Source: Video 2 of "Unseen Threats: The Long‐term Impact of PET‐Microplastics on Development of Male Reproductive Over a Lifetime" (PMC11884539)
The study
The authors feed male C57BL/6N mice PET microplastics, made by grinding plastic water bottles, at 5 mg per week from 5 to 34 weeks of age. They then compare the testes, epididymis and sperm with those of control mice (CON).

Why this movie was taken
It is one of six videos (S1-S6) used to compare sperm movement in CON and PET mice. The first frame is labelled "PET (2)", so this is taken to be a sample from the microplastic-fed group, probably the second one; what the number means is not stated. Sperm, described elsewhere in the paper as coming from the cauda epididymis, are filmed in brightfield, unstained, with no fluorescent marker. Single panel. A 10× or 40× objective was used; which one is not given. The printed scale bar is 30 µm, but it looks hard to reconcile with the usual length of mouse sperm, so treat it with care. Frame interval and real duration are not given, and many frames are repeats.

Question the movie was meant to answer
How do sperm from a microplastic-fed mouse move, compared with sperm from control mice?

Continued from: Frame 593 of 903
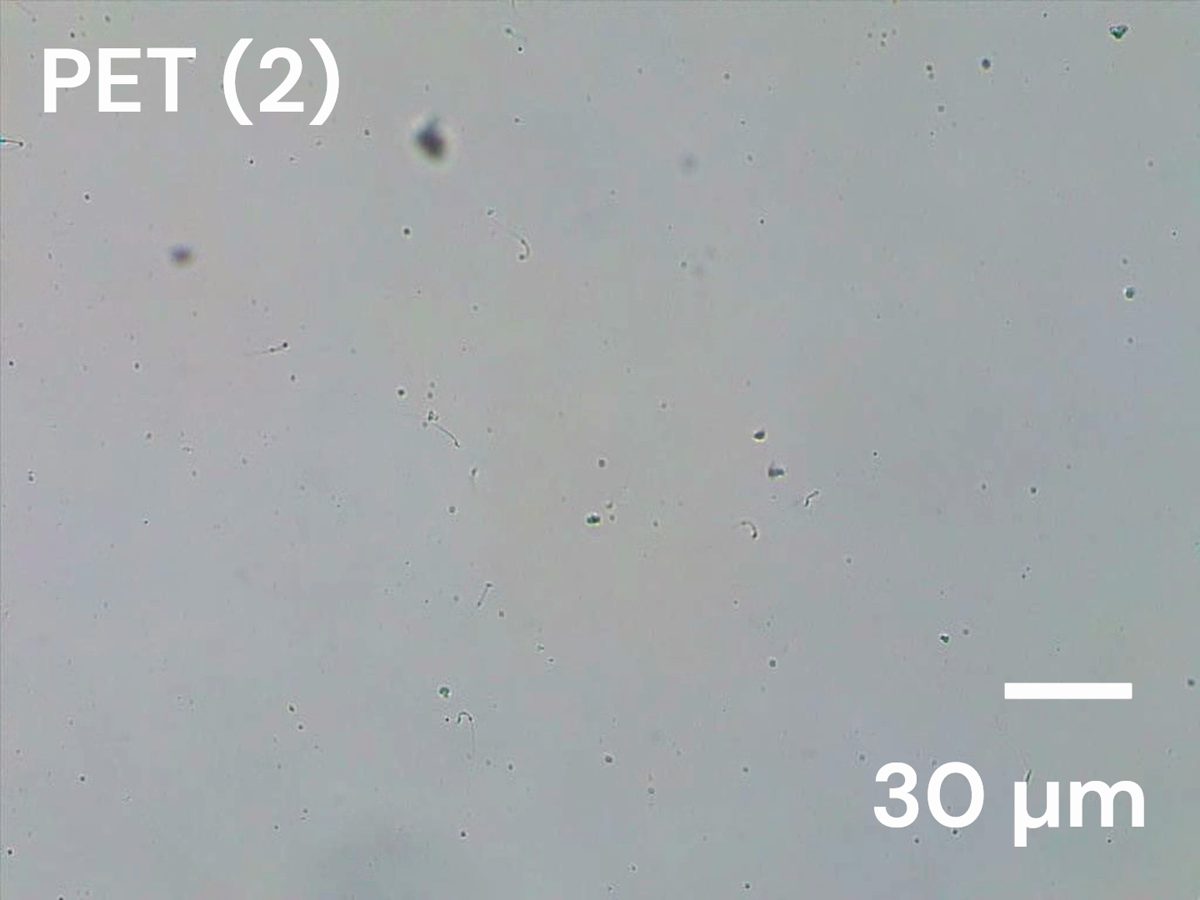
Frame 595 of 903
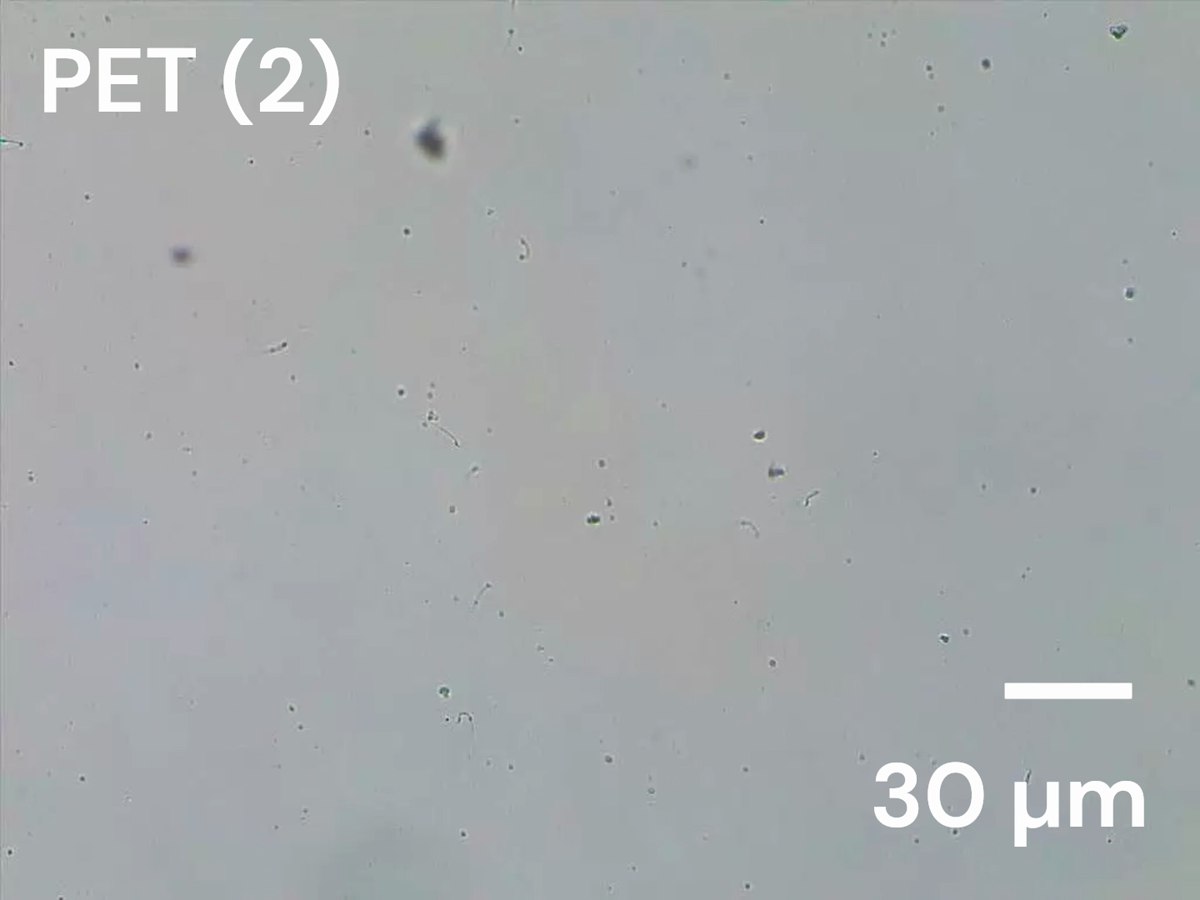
Within a single short step, the active sperm bend again without measurable progress, so their axonemes are working but this interval is too brief to show the net thrust of the slow swimmer. The isolated left sperm keeps its dark front end in place while the shaft behind it curves slightly more. The sperm below the debris cluster swings its shaft from nearly upright to slanted around its upper dark end, which supports that end as the anchor. The next one down keeps its head fixed while its straight shaft takes on a curve, as a bend forming behind a tethered head would. The central-right sperm flattens from its arch and fades, probably by tilting out of focus.

The upper sperm keeps its hook, in line with its slow, pausing beat. Its faint tail disappears, but so does that of the unmoving straight sperm beside the debris, so this is more likely lost image detail than a stroke. The hairpin's bend remains fixed.

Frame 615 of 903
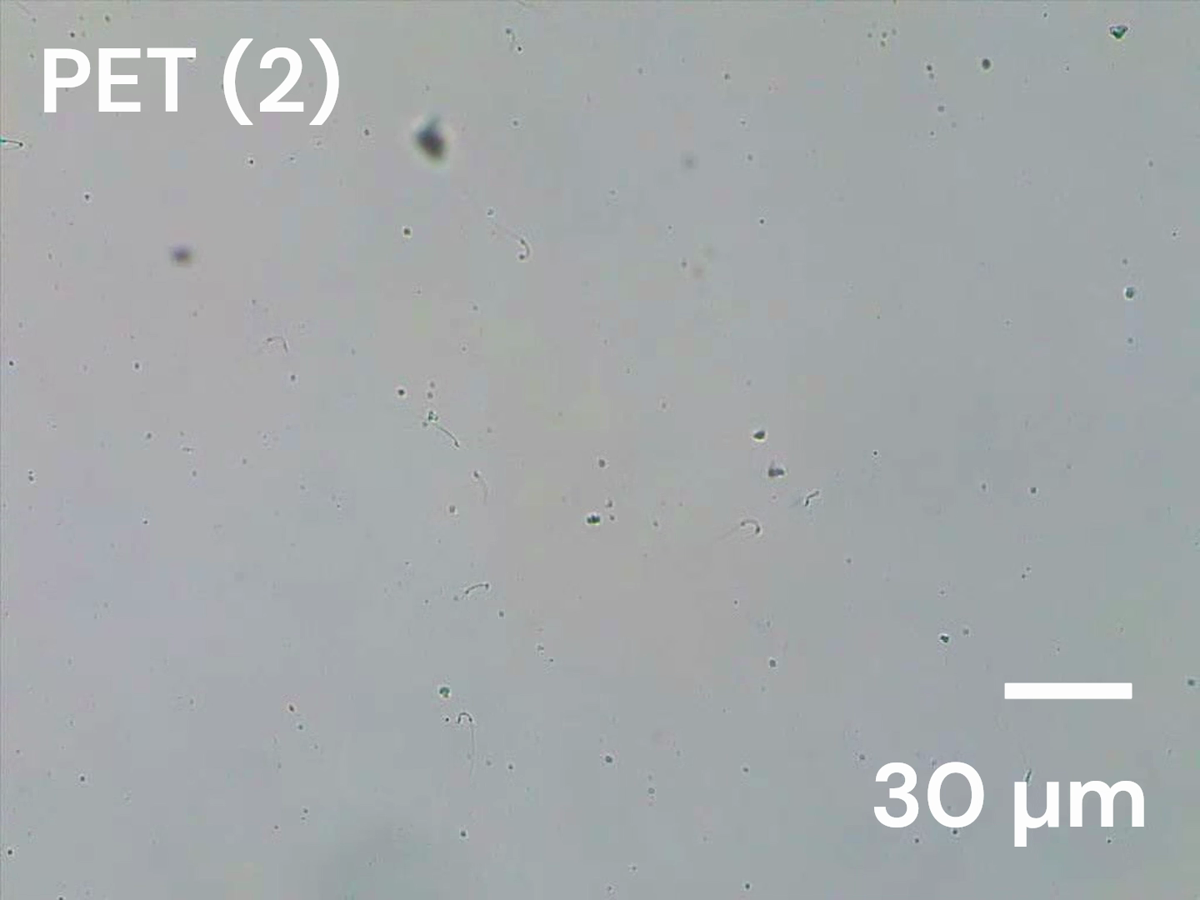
The active sperm go through large bends again over an interval of about one beat, too short for the slow swimmer to show more than a fraction of its length in progress. The isolated left sperm holds its slanted rod at first, fades while turning more upright, then folds into an arch whose far limb drops. At its established pace it would gain only about an eighth of its visible length here, and what it does gain fits that, so nothing suggests a stall; the fading suggests that it rolled or tilted during the beat.

Below the debris cluster, the shaft swings across to the opposite side of its upper end, as a tethered head would allow. The next sperm down keeps its head in place while its shaft rises from slanted to a shallow arch. The central-right sperm flattens, then re-forms a hook near its head with a faint tail behind, consistent with bending concentrated toward the midpiece.

The upper sperm stays hooked and its faint tail is visible again, supporting the view that its disappearance was lost image detail. The hairpin remains fixed.

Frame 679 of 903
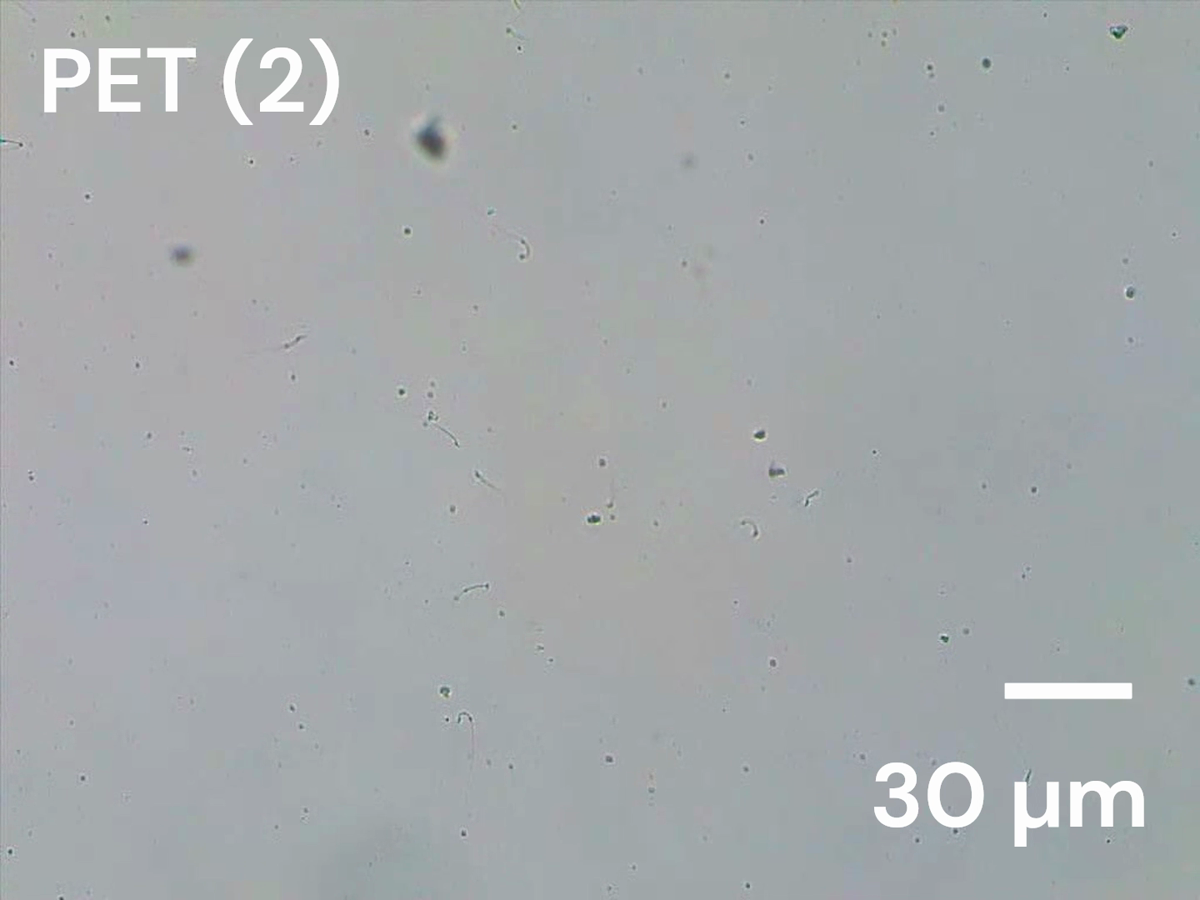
The isolated left sperm gains ground again at much the same pace, by about half its visible length in roughly three beats. It passes from an arch through a slanted rod, a level rod and a rod tilted the other way to a nearly upright curve, then straightens into a slant with a faint tail behind, still heading roughly toward the upper sperm while nearby particles hardly move. Dynein is producing steady net thrust, but each beat buys only about an eighth of the visible length, as inefficient bending or drag near the glass would give.

Beside the central debris, the thin shaft that beats from a dot now stands nearly upright. Earlier it arched over the debris to one side, so this head-held sperm is turning around its head in the opposite direction to the one below the cluster. Opposite turning in one field rules out flow or a moving stage as the cause.

Below the cluster, both tethered sperm swing and curl around steady ends, and the central-right one flattens and re-forms its hook in place. The upper sperm stays hooked, and the hairpin does not change.

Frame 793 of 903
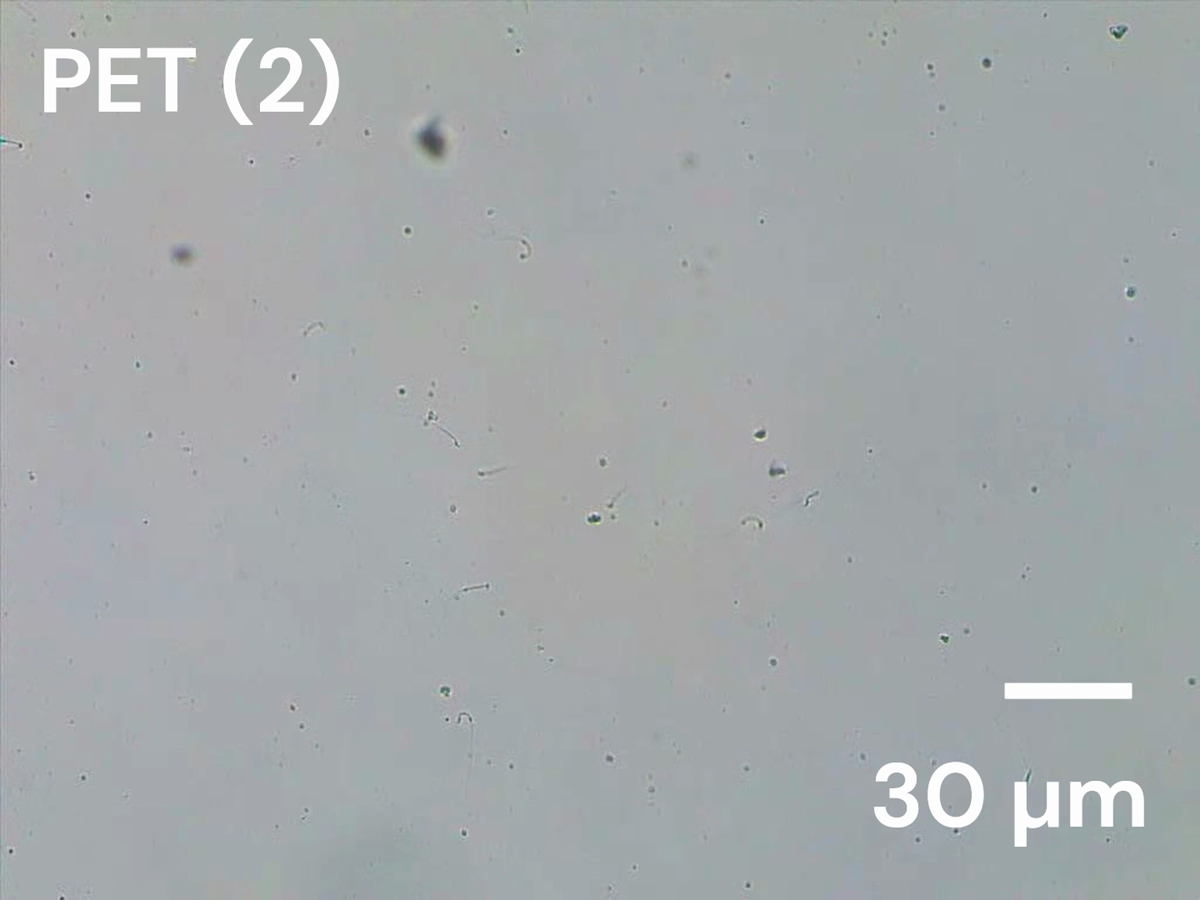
The isolated left sperm keeps swimming slowly. Its axoneme bends from a slanted rod to an arch, through level rods and an opposite curve and back to an arch, yet it again advances by only about two thirds of its own visible length, along the same nearly straight course. Bends to both sides that cancel over each beat, or regular rolling, would keep the path straight, as in free-swimming mouse sperm (PMC4354980).

The sperm below the debris cluster gives the strongest evidence for tethering so far: its dark head stays put while the shaft hooks and sweeps downward again and again, its mean direction creeping round from slanted to nearly level. Its whole shaft has now turned once around the head since the start. Such swinging and spinning need working dynein and ATP, so its lack of progress does not mean a weak motor.

The thin shaft by the central debris vanishes, returns and tilts farther over around its dot, supporting a head-held sperm bending through focus. The upper sperm holds its hook, though its faint tail lies slightly more level, as it did at this stage of its previous slow cycle. The hairpin stays fixed.

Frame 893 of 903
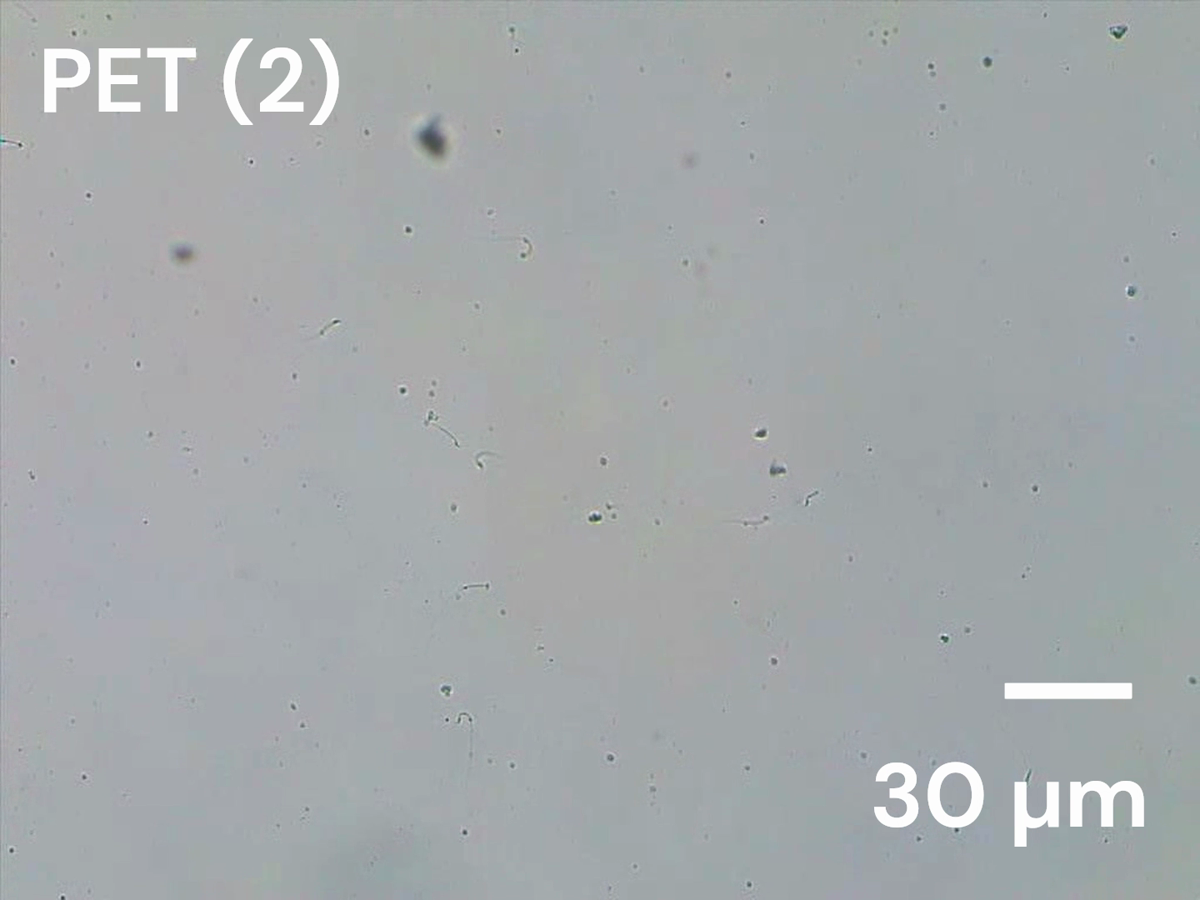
The sperm end the movie as they began: several axonemes beat strongly, yet only one cell clearly swims. The isolated left sperm runs from an arch through slanted and level rods, then an opposite hook and back to a slant. It advances by a little over half its visible length, much as in earlier intervals, so thrust is steady but poorly converted into progress.

Tethering still explains the others. Below the debris cluster, the shaft swings from level into an arch above its nearly stationary head, still turning in the same direction, and the next sperm down swings and returns to almost its starting shape. The central-right one alternates between hook and rod in place, ending flat with a long faint tail. The thin shaft by the central debris disappears, reappears and is lost again, as bending through focus would produce.

The upper sperm keeps its hook while its faint tail settles to level, repeating the slow phase seen before its last opening. The hairpin never changes.

Motility here is mixed, but without controls, neither tethering nor weak progress can be attributed to PET.

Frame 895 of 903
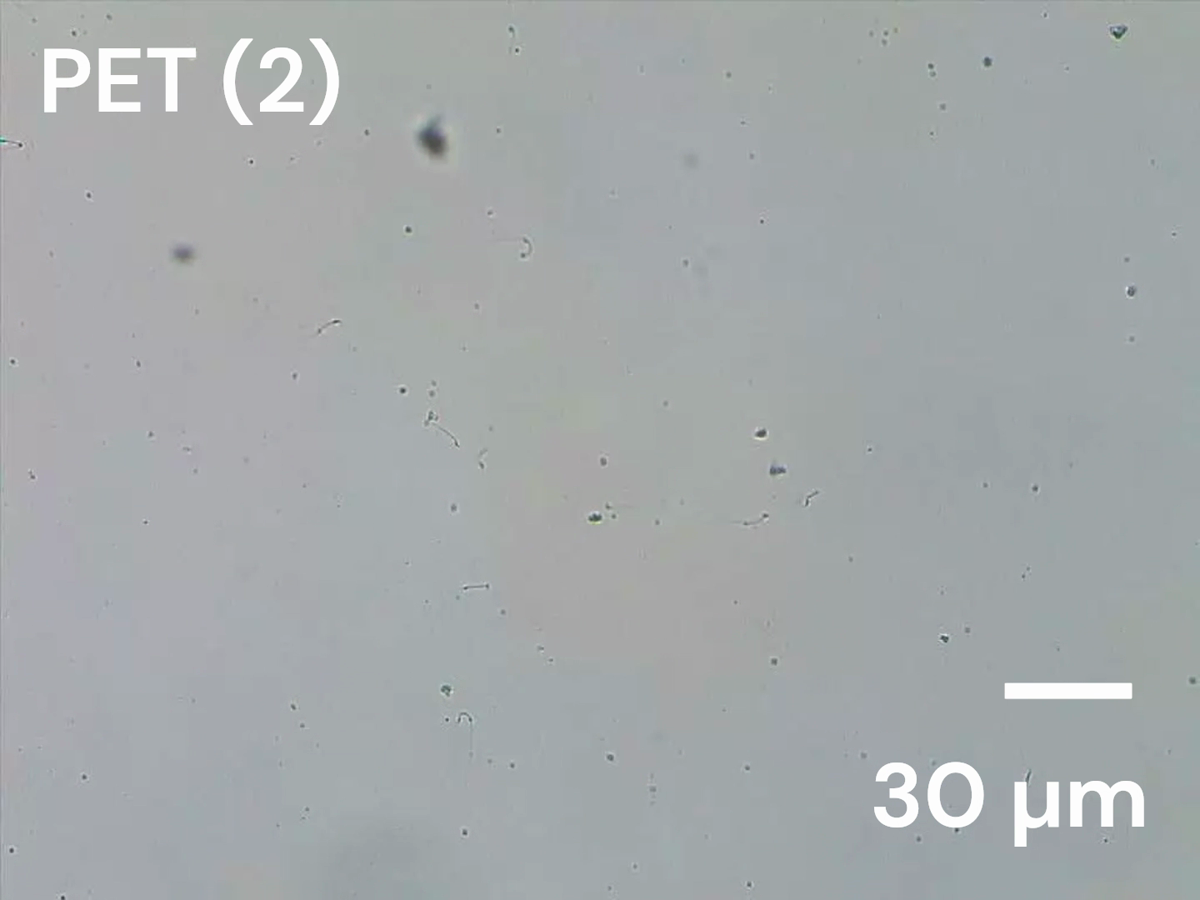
The active sperm complete only a small part of a beat in this short step, and none gains measurable ground. The sperm below the debris cluster changes most: its dark lower end stays in place while the shaft opens from a side-pointing arch into a short, nearly upright, fainter piece. Dynein is bending this axoneme quickly around a held end, probably a tethered head, and the shortening suggests that the shaft also tilted out of focus. The loss of its trailing tail says less, because other sperm lose faint tail detail in the same step.

The isolated left sperm keeps its front end where it was while the shaft behind it curves slightly more, so its slow thrust does not show over so brief a time. The central-right sperm goes from flat to a shallow curve in place, again consistent with tethering.

The next sperm down stays level, as expected for so small a fraction of its slow, 50-frame beat. The upper sperm keeps its hook and the hairpin its fold, so nothing here changes the picture of mixed motility.

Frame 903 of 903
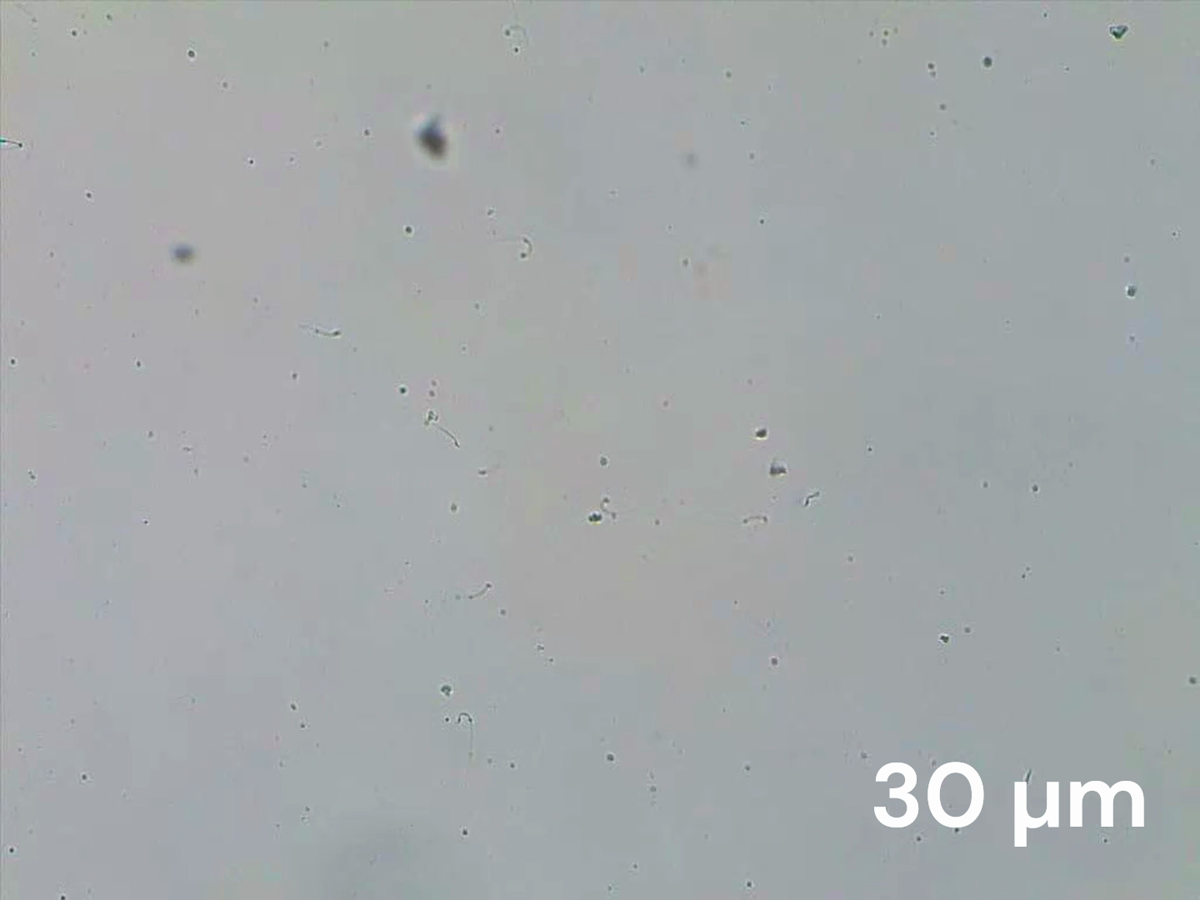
The active sperm keep bending right to the end, and none makes clear headway over this short interval. The central-right sperm gives the best view of a stroke: its shallow sag straightens into a slanted rod, then folds into an arch bent the opposite way, all in one place. Passing through a straight form fits dynein activity switching from one side of the axoneme to the other, though rolling could contribute.

The isolated left sperm likewise goes from an arch to a shallow opposite curve with a faint tail behind, while its leading end hardly advances. The two sperm below the debris cluster change angle around nearly stationary heads, and the thin shaft by the central debris returns as a hook, supporting a tethered cell bending through focus. The upper sperm's hook and the hairpin persist.

This sample therefore contains working axonemes but little progression. Whether PET exposure, tethering or handling limits swimming needs the control movies.

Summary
Mouse sperm swim when dynein slides axonemal microtubules, using ATP to send bends along the tail. Real time is unknown, so times are frame numbers. From frame 1 to 903, a few sparse sperm bent repeatedly while others did not move. The isolated left sperm pivoted on one spot until about frame 115, then swam slowly and steadily along a nearly straight path, about five visible (head plus midpiece) lengths by the end, or roughly an eighth of a length per 20-frame beat. The sperm below the debris cluster beat about every 26 frames around a held head and spun slowly around it, just over one full turn in one direction. The shaft by the central debris turned the opposite way, so flow cannot explain the turning. The next one down (about 50 frames per beat) and the central-right one (about 37) kept bending in place. The upper sperm went from straight to hooked by frame 57, opened again near 505-547, refolded by 575 and stayed hooked: one beat in about 500 frames. The hairpin and the straight sperm never changed. Motility was therefore mixed, with working axonemes but little progression.

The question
Sperm from this presumed PET-fed mouse can beat, but most that beat stay in place and only one clearly swims, slowly (compare frames 1, 301, 593, 793 and 903). A small dark body near the upper sperm also moves about three sperm lengths, but without a visible tail. The control movies look very different: the field is crowded, many sperm cross it at about 0.5 to 1.4 pixels per frame against about 0.2 for the left sperm here, and sperm beating in place cycle in about 10 to 16 frames, although many control sperm are also stuck or still. The other two PET movies also show few sperm and little progression. The contrast supports poorer motility in the PET samples, but it is weak evidence: the three control movies, labelled CON (1) to (3), show the same recording, so there is effectively one control field. Density, focus, sticking and handling also differ or are unknown, and the frame interval and scale bar are unreliable. PET as the cause cannot be read from these movies alone.

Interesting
1. Two tethered sperm spin in opposite directions. In mouse sperm tethered by the head, the side of the head facing the glass sets the direction of this spin, through an asymmetric beat (PMC4354980). These two cells probably lie on opposite sides. High-magnification imaging of the hooked heads would test this, and a reversal after a brief release would confirm it.

2. The upper sperm takes about 500 frames for one beat, opening slowly and refolding faster. Its opposing dynein sets may switch poorly, its ATP may be low, or its head may be stuck. The slowness is clear, its cause uncertain. High-speed imaging with a calcium dye on non-stick glass, then ATP-reactivation of demembranated sperm, would separate these.

3. The hairpin sperm keeps its fold throughout. This could be a structural bend near the midpiece-principal piece junction, where mouse sperm lacking the annulus often bend back (PMC2670831), or swelling after an osmotic change. I am confident that it is fixed, not why. Electron microscopy, annulus staining, viability staining and osmolarity-matched medium would test this.

